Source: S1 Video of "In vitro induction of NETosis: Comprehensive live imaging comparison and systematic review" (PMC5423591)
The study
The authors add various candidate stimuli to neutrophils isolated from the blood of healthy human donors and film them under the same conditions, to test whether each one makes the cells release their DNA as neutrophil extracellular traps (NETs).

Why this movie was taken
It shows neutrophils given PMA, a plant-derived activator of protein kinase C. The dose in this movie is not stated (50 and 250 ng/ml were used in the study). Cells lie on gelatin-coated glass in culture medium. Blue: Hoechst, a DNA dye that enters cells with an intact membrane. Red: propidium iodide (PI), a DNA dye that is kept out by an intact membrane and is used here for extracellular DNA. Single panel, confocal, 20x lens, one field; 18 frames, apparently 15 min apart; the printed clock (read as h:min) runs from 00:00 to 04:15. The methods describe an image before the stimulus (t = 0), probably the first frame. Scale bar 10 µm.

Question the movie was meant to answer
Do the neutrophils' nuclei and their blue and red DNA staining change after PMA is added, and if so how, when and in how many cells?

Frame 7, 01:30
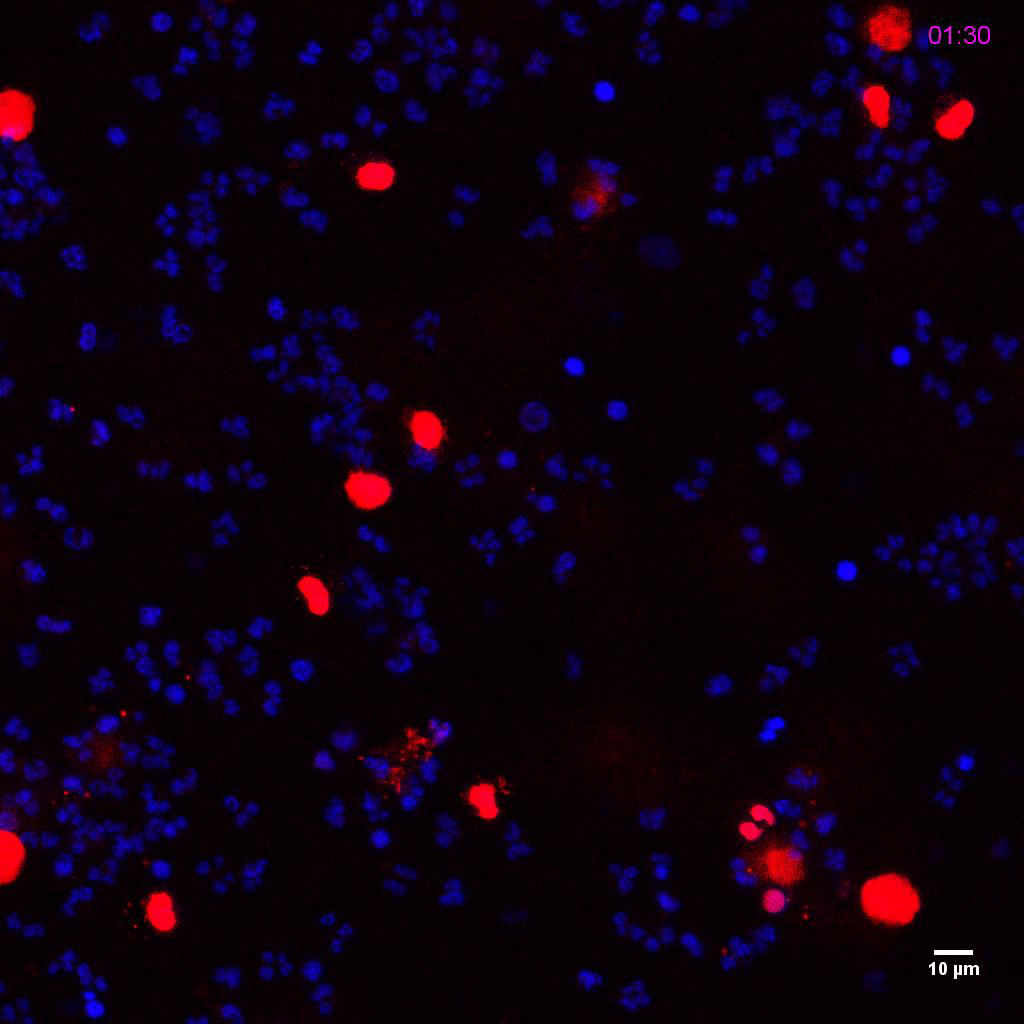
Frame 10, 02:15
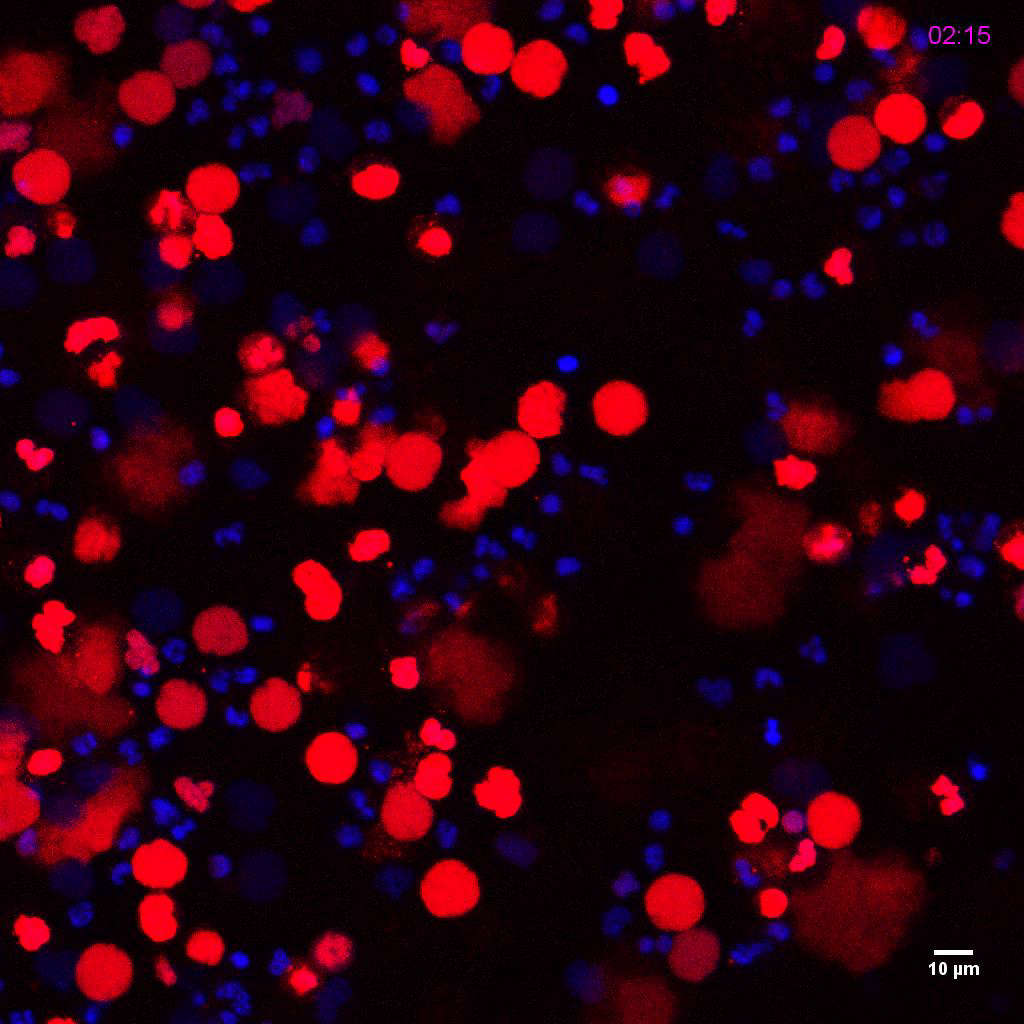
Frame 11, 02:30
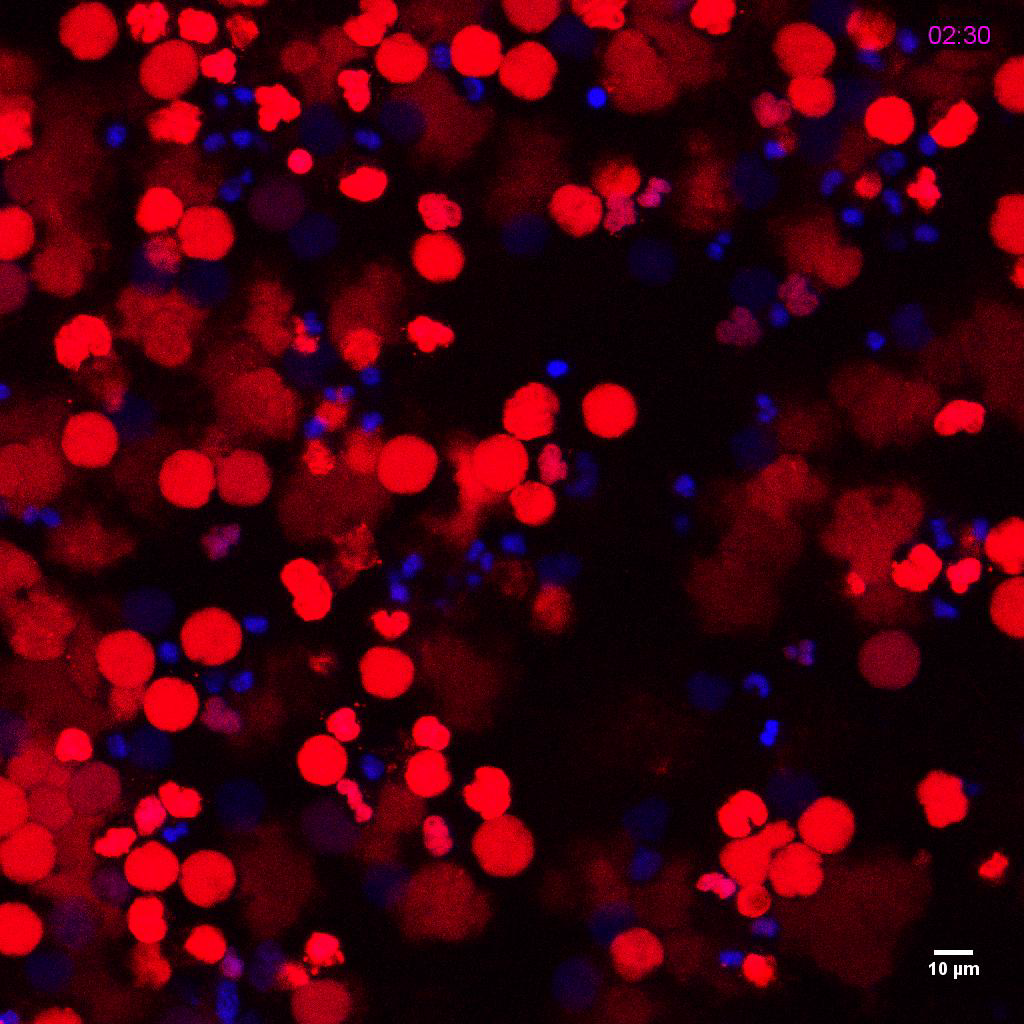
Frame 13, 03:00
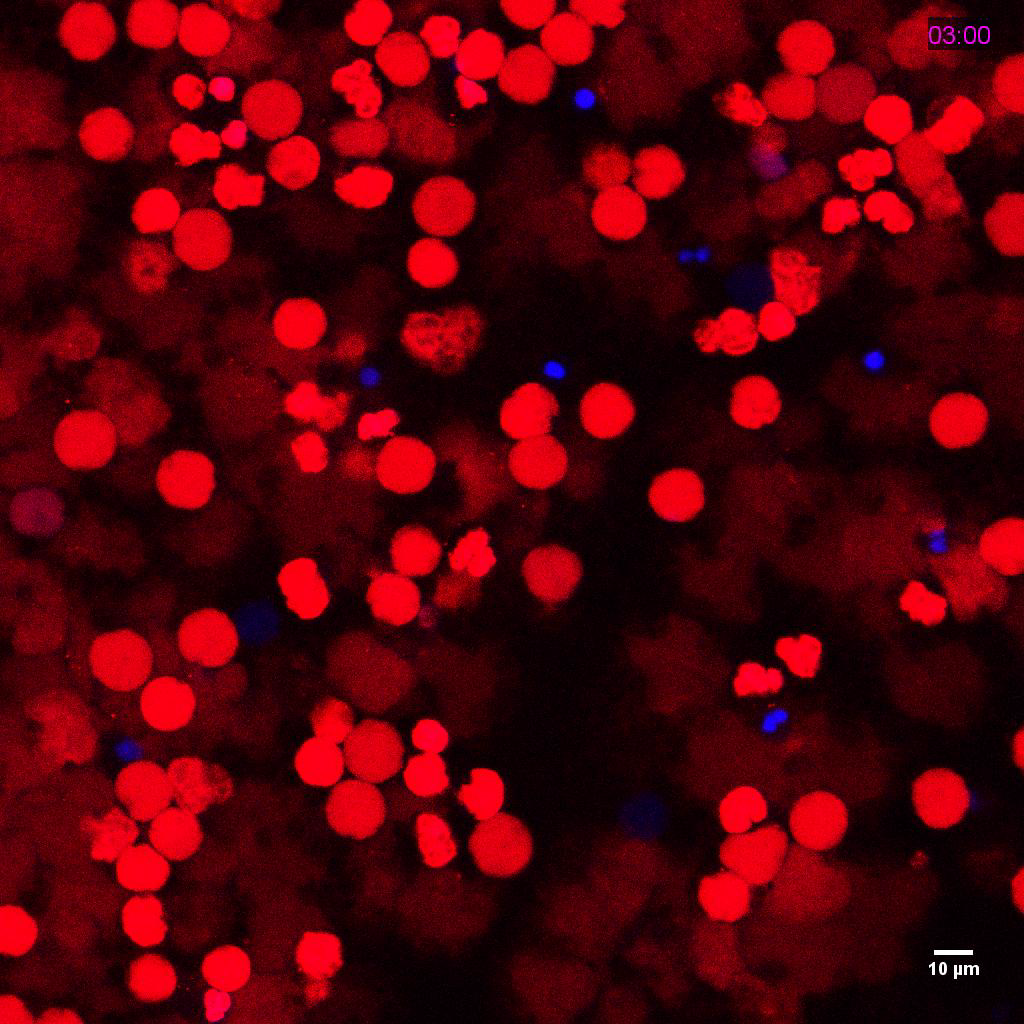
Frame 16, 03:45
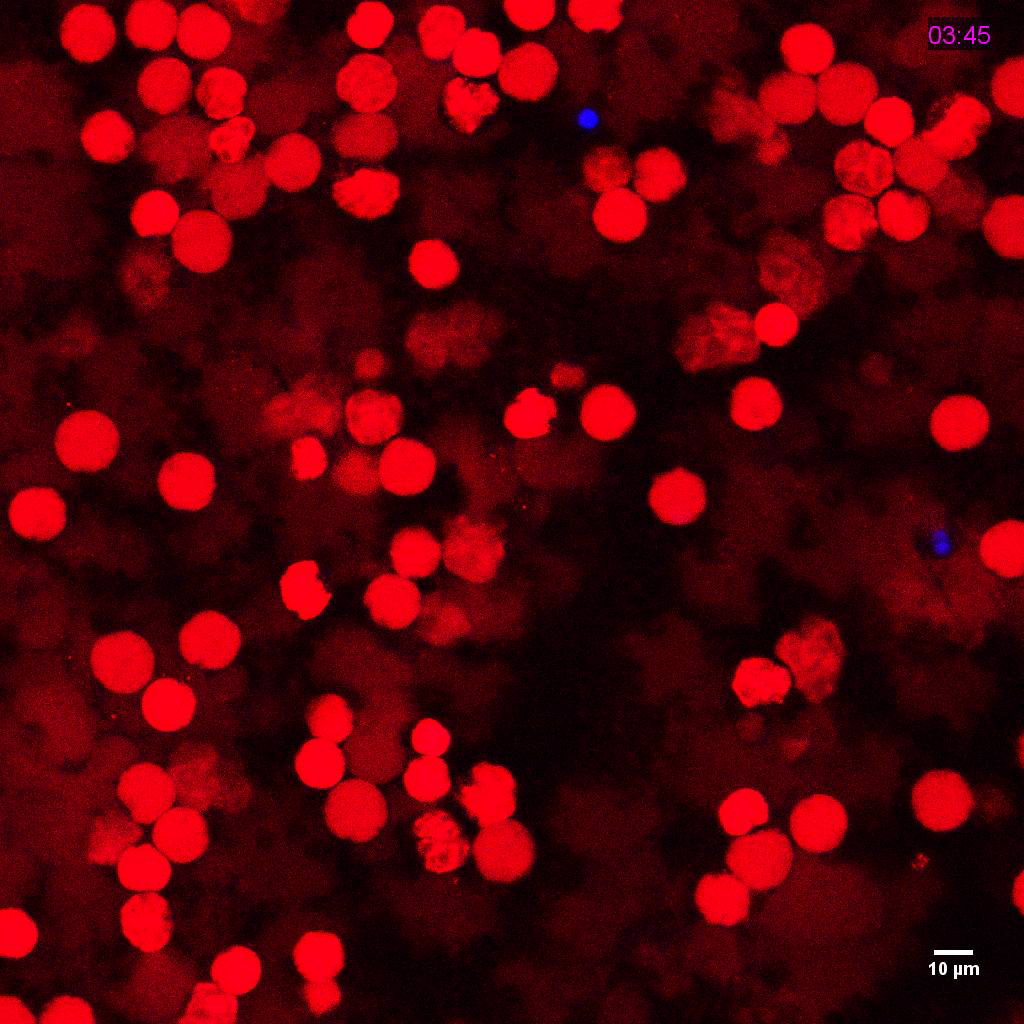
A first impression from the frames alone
The order of swelling and membrane leakage predicts whether DNA disperses or stays as a disc. Frames: most nuclei that swell into pale, PI-negative discs give way to faint, broad PI-positive haze within one or two frames. Most nuclei that admit PI while lobed or compact later swell into bright discs or frayed masses that stay in place. Smooth discs and frayed clouds sit side by side in the same cluster at 03:00, so local medium or dose is unlikely to decide the route. Established: PMA NETosis is usually described as swelling followed by rupture. Inference: swelling behind an intact membrane may build pressure, or weaken lamina and cortex, so the cell bursts. An early leak would relieve pressure and leave a cage around the chromatin. PI-positive counts would then score mainly the cells that did not expel DNA.

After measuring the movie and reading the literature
Swelling before leaking favours DNA dispersal after PMA
In one film of PMA-treated human neutrophils, 43 of 45 scorable cells whose DNA swelled while the membrane still kept dye out went on to scatter their DNA, against 21 of 50 cells that let dye in while the nucleus was still compact, so the order of events goes with the outcome but does not decide it, and the cause was not tested.

What is missing comes first. The claim needs minute-scale tracking, membrane and lamina markers, controlled puncture, a second PMA film and an independent blind scorer. None was available, so what follows is an association in one field of one dish.

After about 1.5 h in PMA these neutrophils begin to die in a wave, by two visible sequences. In the first, the lobed nucleus loses shape and its Hoechst signal spreads into a pale disc about 13 um wide that excludes PI. I found 51 such tracks, mostly in frames 9-12. They move little, and in the next frame PI at the site rises by a median 67-100 grey levels, against 2-5 at control sites. By 03:30, 43 of 48 sites are faint haze and 2 are bright. This half of the observation is firm.

In the second, PI enters while the nucleus is lobed or compact. Such nuclei often swell over later frames to a disc or frayed mass, but retention is far from universal. In semi-blind scoring 29 of 50 scorable compact nuclei stayed and 21 dispersed, against 2 and 43 for pale discs (p=9e-9). For cells entering in frames 9-11 it is 13 of 32 against 1 of 33 (p=2e-4). Frame 10 alone gives p=0.10, all four compact cells of frame 9 dispersed, and the harshest handling of ambiguous cells in that window gives p=0.06. Order shifts the odds; it does not fix the fate.

Three things blur the rule. Some pale discs admit PI as whole bright discs before dispersing. At least one pale nucleus became a lasting disc. About 11 of 47 smooth final discs appeared full-sized within one 15-min gap. The first reader's refuting condition is thus partly met.

Ionomycin checks leak-first only: nuclei become PI-positive while compact, swell in place to about 1,970 px, and 162 objects remain from a peak of 179, although faint haze rises from 2.7% to 19.9% of the field. The stimulus differs, so it cannot show that leakage causes retention.

Swelling that ruptures an intact membrane is known (PMC6138659), and PMC10418979 relates ejection form to membrane degradation and pressure in fixed cells. The source paper contrasts swelling-first PMA with pores-first ionomycin. Left as new is the count of both sequences, with fates, inside one PMA dish.

Pressure relief is untested. A difference in cell state, with cortex or lamina less dismantled in early leakers, is the stronger rival. That PI-object counts mix retained and released DNA follows from the images; how far this biases the paper's percentages was not measured.

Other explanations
(1) Order marks a different death type or cell state: early leakers die a lytic or ionophore-like death with less dismantled cortex and lamina. For: ionomycin cells behave alike; compact leakers of frames 7-8, before the main wave, stayed in 8 of 10 scored (4 more ambiguous). Against: both fates coexist within frames 9-11; no marker tests it. 0.5, the leading rival. (2) Sampling at 15 min misassigns sequences: a short pale stage may precede discs that seem to appear full-sized. For: about 11 of 47 final discs jump to full size; (42,508) is seen pale, part-PI, then a lasting disc. Against: about 28 of 47 show a compact PI+ stage. 0.25 that it explains most. (3) Selection and contamination: compact objects may include debris or haze fragments, and crowded sites pick up neighbours; 18 of 113 ambiguous, and the matched-window result falls to p=0.06 in the worst case. 0.15. (4) Time of death as confounder: frames 9-11 give p=2e-4, but retention among compact cells varies strongly by entry frame (0/4 to 8/8), and late cells had shorter follow-up. 0.15. (5) Display artefact: PI saturates so amounts cannot be compared; frame-to-frame jitter reaches about 10 px in frames 7-18 and was registered; haze is local and lasting. 0.03. (6) Phototoxic leakage: Fig 5B shows PI counts near zero in unactivated cells, but Fig 2 shows the unstimulated PI/Hoechst ratio near 0.18 at 3 h with a large error bar, so not excluded. 0.1. Rivals overlap and do not sum to 1.

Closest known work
Nearest opened: PMC10418979 (two long passages read): 'shoot' and 'cloud' ejection attributed to membrane degradation, chromatin swelling rate and pressure. Same idea that membrane state shapes release; differs in fixed cells, no tracking, and 'cloud' is said to flow from cells whose membranes are already destroyed, which does not match a simple leak-means-retention rule. PMC5423591 (source, opened): the same two orders, assigned to PMA versus ionomycin, no single-cell fate. PMC6138659 (passages): chromatin swells inside an intact cell and ruptures the membrane; same as the pale route, no leak-first comparison in what I read. PMC8458647 (passages): an elastase inhibitor separates SYTOX-positive death from nuclear swelling; same separation, pharmacological. PMC5529471 (passages): dye-permeable neutrophils 35-68 um2 versus NETs >68 um2; retained discs of about 139 um2 here would pass as NETs (my calculation). PMC13012954 (passages): live staging; permeabilised intermediates are not separate classes. PMC5095114 (passages): ionophore/membranolytic DNA release distinguished from PMA NETosis. PMC7132277 (Thiam 2020) could not be opened. Left as new, in 9 searches of the open collection only: both orders counted to fate within one PMA dish, one field.

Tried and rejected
A loose compact-object definition (117 objects: 61 bright, 40 haze, 16 intermediate) was rejected because it admits patches of dispersing haze. Overlap back-tracing of discs merged neighbours and was replaced by galleries. Of two apparent pale-to-bright conversions, (260,969) is a neighbouring disc and (38,514) is genuine. The pale detector gave 34 hits in ionomycin frame 1, which I take to be dimly loaded lobed nuclei; later frames give 1 then 0. Location intensity alone was rejected as proof of dispersal. Scoring hid the order label but I had already seen the galleries and a compact first frame can betray the route, so it is only semi-blind.

